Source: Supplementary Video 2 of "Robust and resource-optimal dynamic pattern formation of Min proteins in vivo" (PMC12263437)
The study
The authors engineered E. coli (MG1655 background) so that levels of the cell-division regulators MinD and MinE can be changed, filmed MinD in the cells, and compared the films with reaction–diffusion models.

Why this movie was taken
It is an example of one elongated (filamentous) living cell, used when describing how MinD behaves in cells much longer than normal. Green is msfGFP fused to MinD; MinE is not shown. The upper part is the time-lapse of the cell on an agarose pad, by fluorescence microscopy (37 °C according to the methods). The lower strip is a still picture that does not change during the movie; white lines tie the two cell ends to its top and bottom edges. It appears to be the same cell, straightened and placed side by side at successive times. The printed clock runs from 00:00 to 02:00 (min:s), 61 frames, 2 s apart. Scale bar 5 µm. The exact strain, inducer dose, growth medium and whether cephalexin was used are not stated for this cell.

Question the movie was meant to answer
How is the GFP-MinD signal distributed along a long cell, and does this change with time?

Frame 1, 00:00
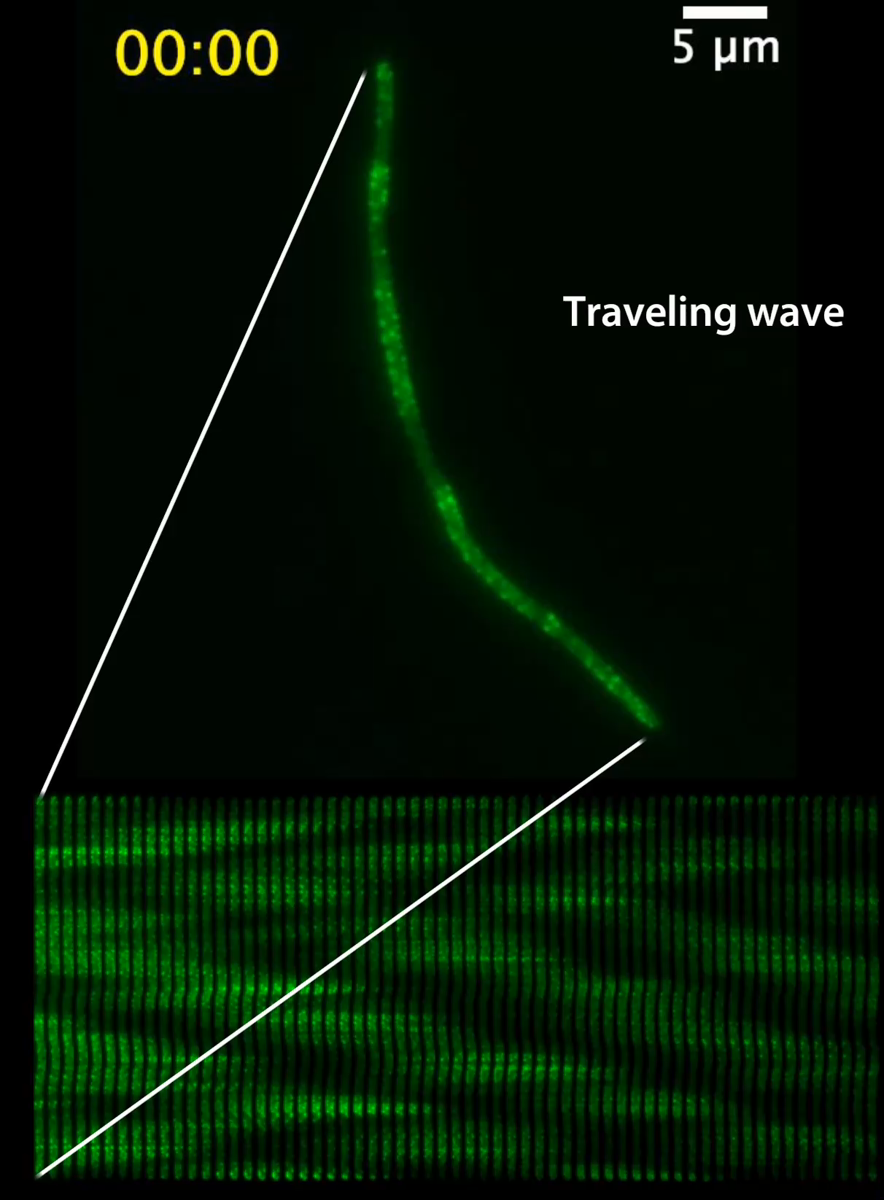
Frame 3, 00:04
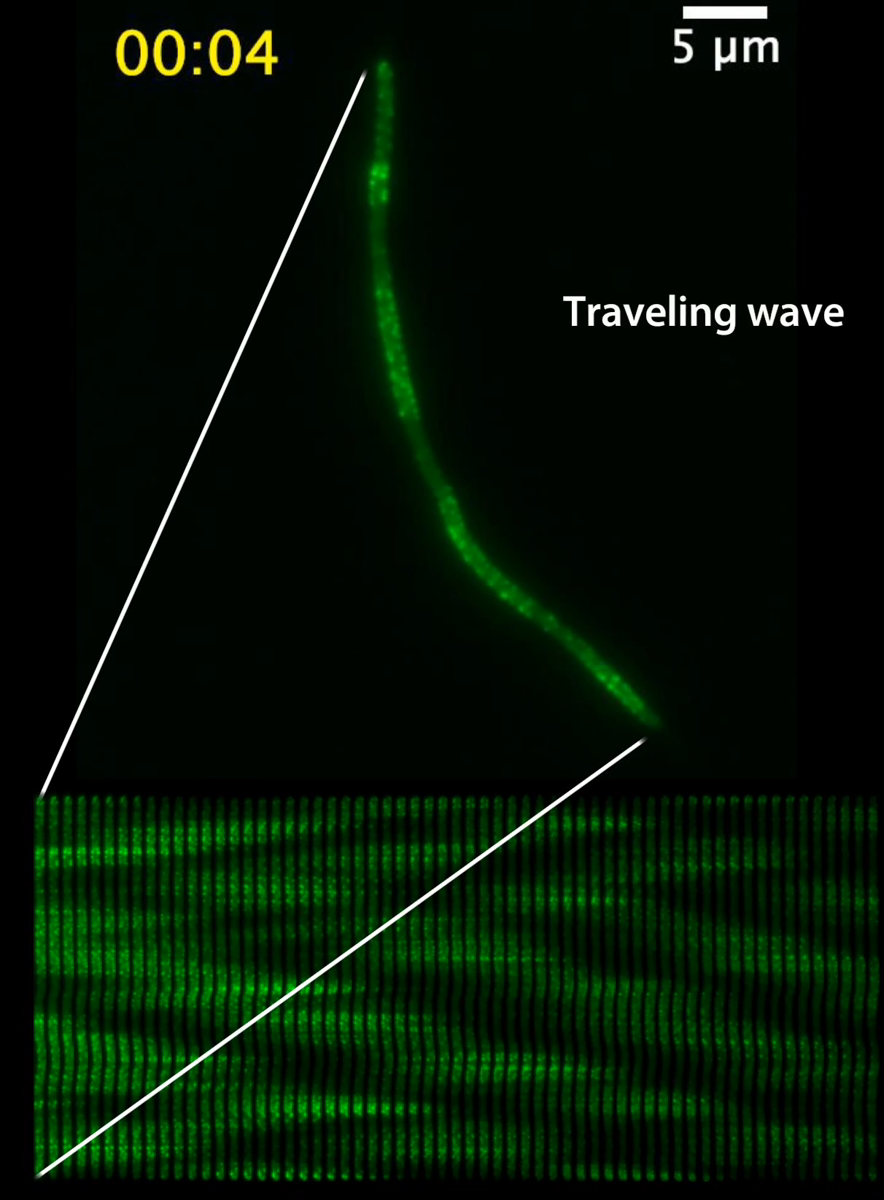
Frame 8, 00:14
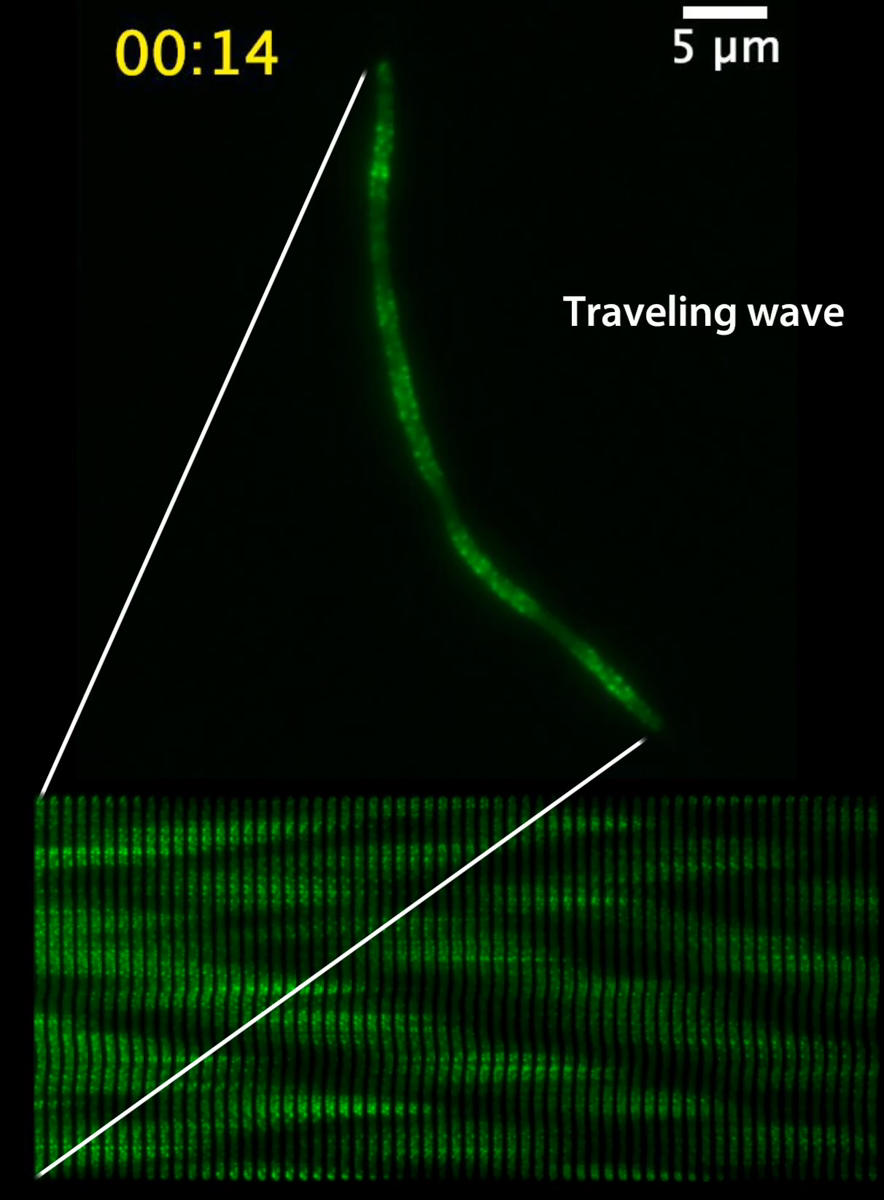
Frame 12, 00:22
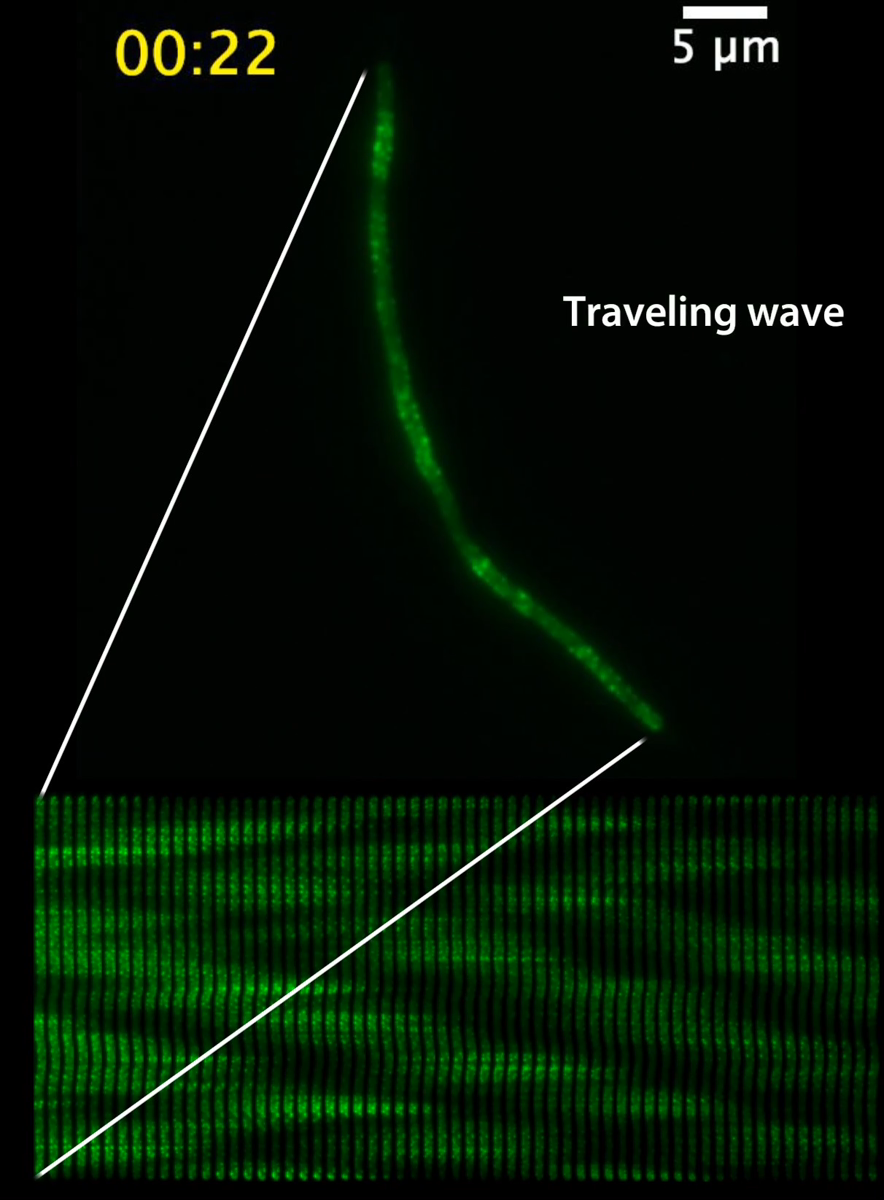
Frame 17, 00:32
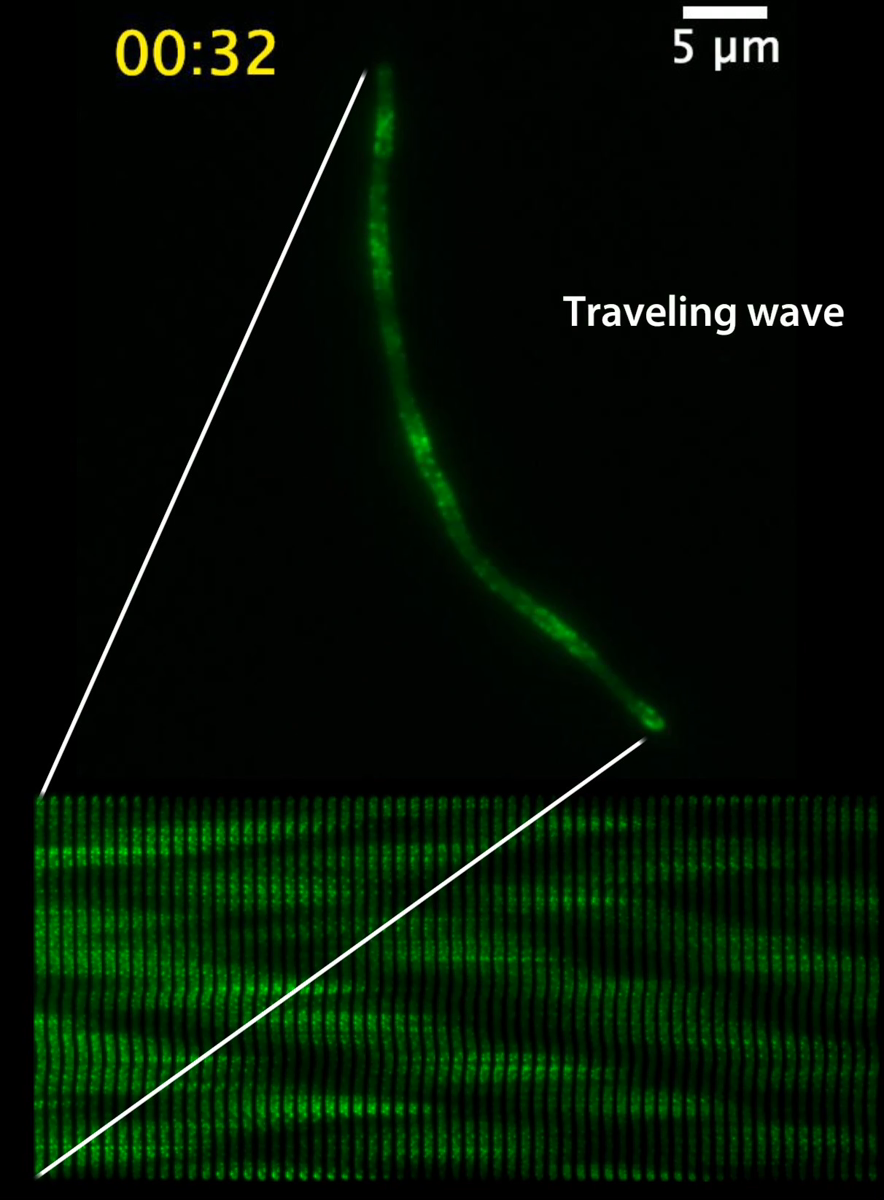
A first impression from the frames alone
A MinD zone collapses at nearly the same membrane site in three successive cycles. Seen: a small MinD cluster fades here at 00:00-00:04. A bright zone shrinks to a spot at the same place at about 00:44-00:56, and another does so at about 01:30-01:40. By eye the three sites agree to within about 1 µm and recur about 45 s apart. Other sites also seem to be reused: the core short of the bend at 00:26-00:46 lies where the source zone's rear edge stalls at 01:22-01:28. The notes describe the stepwise advance but not that the same sites are reused. Inference: a smooth travelling wave would have no preferred sites. Fixed stations suggest either a standing component added to the travelling wave, since steps of 3-5 µm are about half the 8-11 µm zone spacing, or local membrane or nucleoid features that pin MinD. If fixed, the stations would make the time-averaged MinD profile uneven, leaving weaker positions for division.

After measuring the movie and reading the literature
Min wave blinks in place near one pole
In one long bacterium filmed as a travelling-wave example, the division regulator MinD moves smoothly in mid-cell but blinks at nearly fixed places over the last 14 µm before one of its two ends; why it does so was not tested.

Tests that matter for cause could not be run: no nucleoid or lipid stain, no MinE, no moved poles, and only 2.4 periods of one cell. The check across poles came out mixed. What follows is therefore a description of one cell, with a cautious guess at cause.

MinD swings between the poles of a short E. coli. In this 47-µm filament it forms several zones, and the movie is labelled a travelling wave. The first reader saw a zone collapse repeatedly at one place. That is right: in a straightened, bleach-corrected kymograph, two complete collapses, 48 s apart, and the tail of an earlier one, fall within about 0.6 µm of 38.5 µm, which is 8.8 µm from the far pole. Other sites are less exact and some shift by 1.3-2 µm.

Returning to a site once per period proves little, because every periodic wave does so. Amplitude and phase tell more. Near the far pole the amplitude falls to 5% at nodes and phase steps by about half a cycle. None of 300 travelling-wave surrogates carrying this movie's own noise had nodes so deep. In mid-cell the pattern is mostly one-way. So a standing component exists over the last 14 µm before this pole.

Is the pole the cause? The standing share rises steadily towards it, and the authors' simulation shows a travelling wave ending in fixed beads near a closed end (Fig. S19b). Against that, the other pole of this cell shows it weakly until the last period, the share at the far pole falls during the film, and in the mixed cell of Video 3 it is clear at one pole of two and also appears in mid-cell where opposite waves meet. Pole cause is put at 60%. Local pinning remains possible, although the site keeps no extra MinD in its dark phase. Fixed stations along the whole filament are not supported. The time-average is repeatably uneven only near this pole; any effect on division is untested.

Fixed stations also occur in both other movies opened, as their labels say.

The idea is already in the source paper: poles can stop waves, and standing zones arise in the model where waves meet a boundary. Earlier work described standing and travelling waves in long cells. What is left is a measurement in a single cell, of modest interest.

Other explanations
1. Local membrane or nucleoid pinning (about 20% as main cause). FOR: the 38.5-µm site is raised in the time-average in all three one-period windows (1.28, 1.25, 1.14); bright grains persist; the authors mention such inhomogeneities. AGAINST: no extra MinD there in the dark phase (0.59 versus median 0.65; amplitude-trough correlation -0.70); measured static texture on a travelling wave leaves node/peak at 0.70. Pinning without static signal is untested.
2. A mixed regime set by the MinD/MinE ratio, independent of the pole (about 15%). FOR: mixed cells are common in the paper; Video 3 has standing zones away from poles. This cell's dose is unknown. AGAINST: the gradient towards the pole.
3. A smooth travelling wave sampled at its own period (about 3% for the far end). AGAINST: 0 of 300 surrogates. It fits mid-cell better, though some amplitude modulation remains there.
4. Imaging artefact (about 2%). AGAINST: no drift; same peaks with a smooth bleach fit; neighbours are in antiphase.

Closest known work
Nearest: PMC12263437 (source, opened). Same: poles alter waves, mixed patterns, and a simulated travelling wave that becomes beaded near an end (Fig. S19b). Different: not measured in this cell.
PMC3854456 (Bonny 2013, opened by keyword passages): standing waves with several nodes, travelling waves and packets in long E. coli, and transient travelling waves between standing states; the passages read do not show both at once with a standing zone at a pole.
PMC4923923 (Wu 2016, opened by passages): striped oscillations in filaments from synchronised growth and depletion of zones.
PMC9177070 (Takada 2022, opened by passages): standing/travelling choice by MinD/MinE balance in artificial cells, with switching in time.
Left as new: only the measurement in one living cell of how the travelling share gives way to a standing share over about 14 µm.

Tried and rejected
Pole effect as a rule: clear at only 2 of 4 poles in the main cell and Video 3, so the claim is narrowed to one pole of one cell. A steady standing share: it falls from 0.83 to 0.58-0.62 over the film. Fixed stations along the entire cell: not supported (r=0.18). Exactly equal half-wavelength spacing: rejected. All stations equally fixed: the 32-33, 41.6-43.6 and 11.6-12.9 µm sites shift by 1.3-2 µm between cycles. Uneven time-average over the whole cell: r only 0.14-0.21, against 0.91 and 0.81 at 36-45.5 µm. Raised static signal at stations: not found. SI-style domain counting: zones merged (8 counted, about 25 expected if standing, 17 threshold), which taken at face value favours a travelling class for the whole cell, but my smoothing and size cut-off make it unreliable. First centreline followed a drawn white line and was refitted. Effects on division: untestable (no FtsZ, 2 min).

